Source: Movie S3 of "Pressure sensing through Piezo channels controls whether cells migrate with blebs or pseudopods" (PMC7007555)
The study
The authors film Dictyostelium amoebae moving under a thin agarose layer on glass. A "cell squasher" plunger can press on the agarose to apply a defined uniaxial load, and overlay stiffness can be varied. They score two kinds of projection: blebs (rounded, abrupt, membrane initially free of F-actin, leaving an F-actin scar) and pseudopods (irregular, slower, F-actin always at the leading edge).

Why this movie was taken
It is cited with Movie S4 where migration is compared across loads and overlay stiffnesses. The cells are most likely aggregation-competent wild-type Ax2 expressing ABD120-GFP (green, F-actin reporter), in a cyclic AMP chemotaxis assay. The supplied caption does not give the load or agarose percentage, so these are unsure, as is the gradient direction in the frame. Single panel, one cell. White asterisks are the authors' annotations. The printed clock runs 00:00:00 to 00:03:18, read as h:min:s, about 2 s per frame. Scale bar 9 µm.

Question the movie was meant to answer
What projections does the cell make under this mechanical condition, and how does it move?

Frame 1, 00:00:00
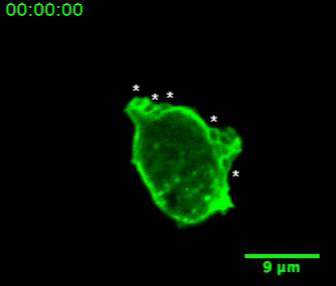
This Dictyostelium amoeba crawls in the thin space between glass and agarose, and must push the overlay aside to advance. It can do so in two ways. In a pseudopod, actin polymerises against the membrane and pushes it outward. In a bleb, myosin-II-driven cortical contraction raises internal pressure until membrane tears free of the cortex and cytoplasm inflates it; a new cortex then assembles beneath the bare membrane while the abandoned one persists briefly as a scar. ABD120-GFP, which binds F-actin, can distinguish the two. The experiment asks how mechanical resistance shifts the balance between them.

The cell already appears to be blebbing. A continuous F-actin cortex encloses a dim cytoplasm, and two clusters of small rounded compartments, about 1–2 µm across, project from one end and one flank, near the authors' asterisks. Their F-actin outlines inside and outside suggest successive blebs, each with a rebuilt cortex beyond an older scar, though a still cannot show how abruptly they formed. The smooth, thick cortex between the clusters has not detached. A dense, spiky F-actin patch near the opposite end is probably a contracting or adhering rear, and the nearby puncta may be endocytic or adhesion-related actin. Direction of travel is still unknown.

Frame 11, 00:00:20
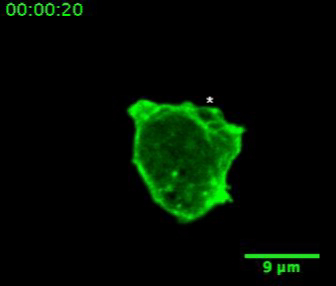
The cell is adding blebs one beside another, extending its front into the gap between the two older clusters. By 8 s a shallow new bleb has lifted beside the flank cluster, and by 14 s a larger one has risen next to it, advancing about 1 µm in 2 s from cortex that was smooth and attached at the start. Its outer edge is faint at first while the original cortex stays bright beneath it as a scar, as expected if pressure tore the membrane free before actin arrived. F-actin on that edge strengthens by 16–20 s, so the new cortex is rebuilt within seconds.

The outermost bleb of the flank cluster meanwhile fills with F-actin, and within about 8 s its edge sharpens into a dense corner roughly 1 µm farther out, probably through actin-driven growth on a freshly rebuilt cortex. The arcs inside the older flank blebs fade, showing scar disassembly that merges these compartments with the cell body. Bleb edges probably make neighbouring membrane easier to peel, which would explain the sideways spread. The actin-rich patch at the opposite end has drawn in by about 1 µm, supporting its being the rear, although net travel is still small.

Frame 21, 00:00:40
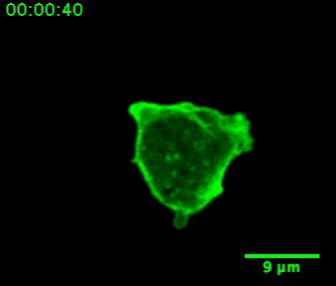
The cell now adds a larger actin-driven projection to its blebbing, so it appears to be using both modes at once. At about 26 s a small, faint-edged bleb fills the notch beside the previous one. From about 28 s the neighbouring flank corner grows as a ragged lobe filled with F-actin to its edge, reaching roughly 1.5 µm past its old outline by 40 s. That slow, irregular growth fits a pseudopod, although a small dark compartment within it could be a minor bleb or a membrane fold.

Behind these projections, the cell dismantles the smaller scar arcs, while part of the original cortex persists as a long scar.

The opposite end draws in by about 1 µm and its spiky patch smooths, probably through myosin-II contraction and release of adhesions. There a faint nub, present since the start, swells into a small rounded knob about 0.9 µm longer, faint at 30 s and rimmed with F-actin by 34 s. It is probably a rear bleb, suggesting that pressure can also breach weak cortex away from the front, though some membrane left behind during retraction may contribute.

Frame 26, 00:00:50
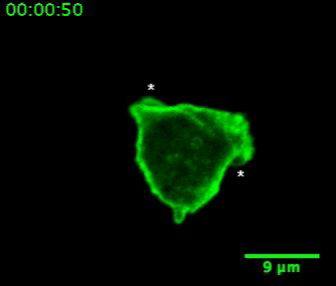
The cell now blebs at two well-separated places while its pseudopod-like lobe keeps spreading, so both modes are running together. On the front edge, beside the actin-rich corner opposite the lobe, membrane begins to lift at about 46 s and by 50 s forms a cap roughly 3–4 µm wide and 1 µm high. Its rim is faint at 48 s and sharper at 50 s, while the old cortex stays intact beneath it as a scar. A smaller bleb appears by 48 s in the hollow where the lobe meets the flank. In other work on these cells, blebs favour concave regions, where membrane tension helps pull membrane off the cortex; the lobe may have created such a site.

The lobe itself creeps about 1 µm along the flank with F-actin at its edge, strengthening the pseudopod reading. The earlier long scar shortens, and the rear knob draws in by about 0.6 µm, probably through contraction of its new cortex. The puncta dim abruptly at 46 s, possibly from a focus shift rather than actin loss.

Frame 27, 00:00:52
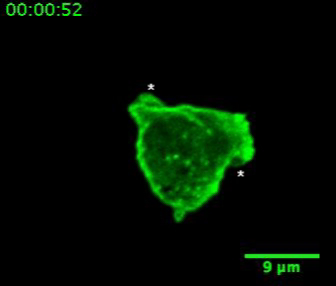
The cell is still inflating its front bleb, pushing the cap beside the actin-rich corner about 0.5 µm farther out in 2 s, faster than the lobe's creep of about 1 µm in 10 s. Such speed fits pressure-driven expansion. A fainter arc now lies between the outer rim and the original cortex, roughly where the rim stood at 50 s. It may be young cortex already left behind as a second scar, meaning that membrane tore free again before the first bleb stabilised. A change in focal plane could also contribute to this arc.

The small bleb beneath the lobe barely changes and its rim stays faint, so its expansion has probably stalled while its cortex is still sparse. The lobe and rear knob hold nearly still.

Puncta reappear together across the cell body as a ring-shaped structure disappears, supporting a focus shift, probably toward the glass-facing cortex, rather than sudden actin assembly.

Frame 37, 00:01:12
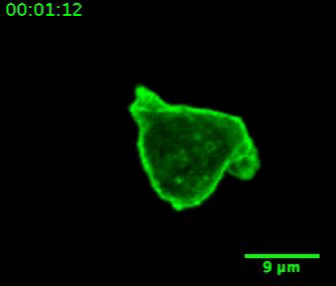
The cell now pushes out a second bleb from the hollow beneath its lobe, while the lobe's own actin-driven growth stops. The small bleb there stays stalled until about 62 s; a faint edge lifts at 64 s, and by 66 s a rounder compartment stands about 1.2 µm beyond the old edge, reaching nearly 2 µm by 72 s. Its rim gains F-actin between 66 and 72 s, and bright arcs left inside are probably scars of the earlier boundaries. Over the same period the lobe loses its dense F-actin filling, and its ragged edge smooths and draws in by up to 0.7 µm. Pressure may thus be breaching membrane beside a weakening pseudopod, though which change causes the other is unclear.

The front cap extends about 1 µm, mostly by 58 s, while F-actin fills it and shapes it into a narrow, pointed projection, and then halts. Because the filling began during the advance, actin-driven growth may have contributed before cortical rebuilding stabilised the bleb.

The rear knob is almost completely drawn into the body, and the rear edge advances about 0.5 µm, consistent with continued contraction.

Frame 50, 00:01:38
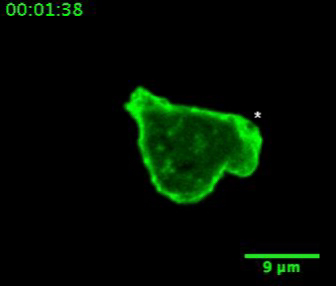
The cell switches back to actin-driven growth on its flank, then blebs again beside the new projection. From about 74 s F-actin thickens along the outer edge of the flank bleb, and a ragged, F-actin-filled bulge spreads from there back along the flank toward its corner. The edge advances about 0.9 µm by 84 s and 1.2 µm by 94 s, roughly a third as fast as the first seconds of the bleb beneath it, which fits a pseudopod growing out of a stabilised bleb. The scars inside fade meanwhile, so the bleb opens into the cell body.

Between 94 and 98 s the notch between this bulge and the flank corner becomes a rounded, dim pocket about 1 µm across, with a thin outer rim and dense F-actin beneath. It is probably a new bleb over its scar, now marked by the authors' asterisk, and its position supports blebbing from concave membrane.

The pointed front projection also gains about 0.6 µm on its outer side, filled with F-actin, and the scar across its base fades. The rear absorbs its last knob and advances about 0.8 µm, so the body follows slowly.

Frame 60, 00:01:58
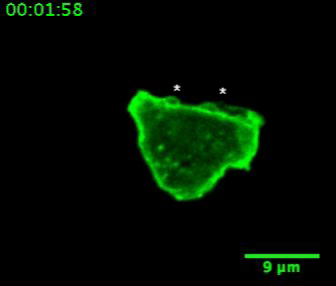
The cell moves its blebbing from the flank to the front edge, peeling membrane from cortex that had stayed attached between its two actin-rich corners. The flank pocket is absorbed by about 112 s as its dense scar disperses. By 108 s a rounded bleb about 1.5 µm wide has formed beside the front projection, where there was only a slight bump; its rim strengthens within about 4 s, then the bleb holds its size.

At about 114 s a faint edge lifts from the middle of the front. By 118 s a chain of shallow blebs runs about 6 µm to the flank corner, over the original cortex, now a bright, continuous scar. The fainter rim toward that corner suggests the peeling spread that way. The corner had just sharpened with F-actin, perhaps making the adjoining edge concave and easier to detach.

The flank pseudopod stops advancing, and the rounded bleb below it draws in by about 1 µm to an angular, F-actin-rich corner. The front projection also compacts slightly and the rear advances about 0.4 µm; such contraction could supply pressure for the new blebs.

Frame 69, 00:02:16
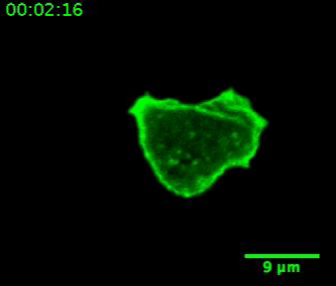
The cell turns its shallow front blebs into a single pointed projection, mainly by pressure and then, probably, by actin assembly. Within 2 s the faint middle of the bleb chain bulges about 0.5 µm farther out, and by 128 s it stands about 1.8 µm out. F-actin gathers steadily at its tip over those seconds, the tip sharpens, and it then advances only about 0.4 µm more by 136 s. That slowing, with F-actin at the edge, suggests pseudopod-like growth from a stabilised bleb, as on the flank earlier, but most of the advance came while the edge was still filling, so pressure may have done most of the work.

At 128 s a faint-edged bleb, marked by an asterisk, fills the hollow between this tip and the flank corner; its rim gains F-actin by 136 s. This again fits blebbing from concave membrane. Behind it, nested scars record successive detachments, and the oldest fades toward the flank corner as it disassembles.

The rounded bleb beside the older front projection flattens as F-actin fills it, the haze inside the flank disperses, and the rear advances only about 0.3 µm.

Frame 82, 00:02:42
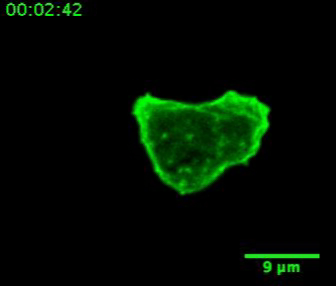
The cell makes one more bleb, then pauses and consolidates its front. From about 138 s, membrane lifts from the hollow between the shoulder of the pointed projection and the flank corner, beside the asterisk. Its edge is faint at first, gains a clear F-actin rim by 144 s, and has advanced about 1.5 µm by 148 s. This again fits blebbing from concave membrane. F-actin then spreads through the compartment, leaving only small dark gaps, and the edge holds its position, so the rebuilt cortex has probably stabilised it.

Behind it the nested scars thin and blur, until by 162 s the former bleb space is nearly continuous with the cell body. The pointed projection blunts and draws in slightly, suggesting that its actin-driven growth has ended. From about 158 s a row of F-actin puncta and a faint line cross the cell body from the front to the lower flank; this may be a fold or adhesion-linked array in the upper or lower cortex, which a single plane cannot settle.

The lower flank corner shrinks to a thin spike by 148 s, which is almost gone by 162 s; it was probably a retraction fibre. The rear narrows to a point and advances about 0.4 µm, and the body as a whole shifts by a similar amount.

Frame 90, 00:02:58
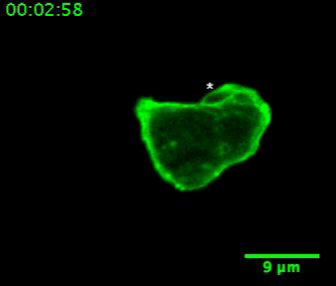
The cell resumes pressure-driven blebbing after a pause of about 15 s. At 164 s a faint-edged bleb lifts from the small hollow between the blunted projection's tip and the flank corner, and gains a clear F-actin rim by 168 s. By then membrane has also torn from the concave front edge on the tip's other side. By 170 s this second bleb, roughly 4 µm wide, overrides the tip, leaving the tip's old cortex inside as an F-actin partition between the two compartments. Both sites again fit blebbing from concave membrane, and the first detachment may have eased the second.

From 170 to 178 s F-actin thickens the outer rim, mostly over the old tip, and expansion slows; the scars persist. Meanwhile the older front projection compacts, the lower flank smooths and the rear rounds and advances about 0.5 µm, consistent with cortical contraction that could supply the pressure. The puncta fade as a ring-shaped structure reappears, probably another focus shift; the faint F-actin line across the body remains.

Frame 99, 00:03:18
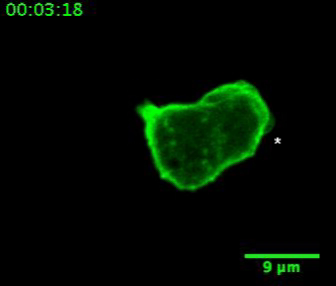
The cell spends most of this interval consolidating its front, then blebs again. Up to 192 s the outline barely moves: the older compartment, between the former tip and the flank corner, loses its inner boundary and opens into the cell body, while the second bleb on the tip's other side narrows but keeps its scar. By 194 s a small faint rim has lifted atop the front, and by 198 s a faint-edged bleb, marked by an asterisk, protrudes about 0.5 µm from the flank corner over a bright, intact cortex. Membrane has probably just detached at both places, with actin still sparse. Little concavity was visible at the flank site, so concave shape favours blebbing but may not be required.

The older front projection condenses inward, leaving a dim tip from about 188 s that could be retracting membrane or a tiny bleb. Its flank draws in about 0.4 µm, but the rear hardly advances. Over this movie the cell has used mainly blebs, with intermittent pseudopod-like growth, reshaping its front repeatedly for little net travel. Without a known load or matched control, that balance cannot be attributed to pressure.

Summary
Myosin-II contraction of this amoeba's cortex probably supplies the pressure that tears membrane free as blebs. ABD120-GFP shows each bleb starting with a faint edge over the old cortex, then gaining a visible F-actin rim within about 2–6 s, which goes on brightening for up to about 10 s while the scar disassembles. The cell already carried bleb clusters at 0 s and added blebs beside the flank cluster at 8–20 s, while an older bleb there filled with F-actin. From about 28 s an actin-filled, pseudopod-like lobe grew, while new blebs formed at the front and beneath the lobe (46–72 s). Ragged actin-driven growth returned on the flank at 74–94 s. A chain of shallow blebs lifted along the front at 114–118 s and sharpened into an actin-tipped projection by 136 s. Further blebs came at 138–148 s and 164–170 s, with pauses between, and a last one on the flank by 198 s. The rear drew in about 4 µm and the cell became wider, and its centre shifted about 4 µm.

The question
The movie answers this partly. The cell makes mostly blebs, with a few pseudopod-like projections, and often runs both together. Faint edges over intact cortex at 12–14, 48, 118, 168 and 198 s show blebbing most clearly, and several such edges jumped 0.5–1 µm within 2 s. F-actin-filled growth of about 0.1 µm per second at 28–40 s and 74–94 s supports pseudopods, less securely where it starts from a bleb; the projection of 118–136 s advanced mostly before its tip filled with F-actin. The cell moves slowly, at about 1.3 µm per minute, by stepwise front expansion and gradual rear retraction (compare 0 and 198 s). For scale, Dictyostelium cells in 1.7 µm-high channels moved up a cAMP gradient at about 5 µm per minute [PMC5051935]. The companion Movie S4 shows a rounder cell that blebs around most of its outline and shifts only about 0.7 µm in the same time, so bleb-rich cells in this study can be still less mobile. Because load, agarose stiffness and gradient direction are unknown for both movies, they cannot show that pressure caused either behaviour or whether movement was chemotactic.

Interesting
1. Stabilised blebs seem to become sites of actin-driven growth (0–8 s, 74–94 s, perhaps 118–136 s). Actin that forms behind blebs is reported to contain some Arp2/3, and SCAR marks pseudopods [PMC5800805], so the rebuilt cortex may recruit SCAR. Moderately sure; continued pressure could contribute. Image SCAR with a membrane marker, and inhibit Arp2/3 acutely after a bleb forms.

2. The long flank between the older front projection and the rear showed no bleb, while other regions blebbed repeatedly. Its cortex may be better linked to membrane, or its gently curved shape may be protective; even concave regions beside the rear often do not bleb in these cells [PMC5532237]. Sure of the pattern, unsure of the cause. Map talin and myosin-II along the edge, and weaken linkage in talin mutants.

3. The older front corner stays F-actin-rich and nearly in place for about 100 s, then draws in by about 1.5 µm as the opposite front extends. It could be a slowly yielding adhesion that tethers the cell, or a losing front. This is a guess. Use interference reflection or TIRF to find glass contact, cut the corner with a laser, and image Ras or PIP3 activity there.

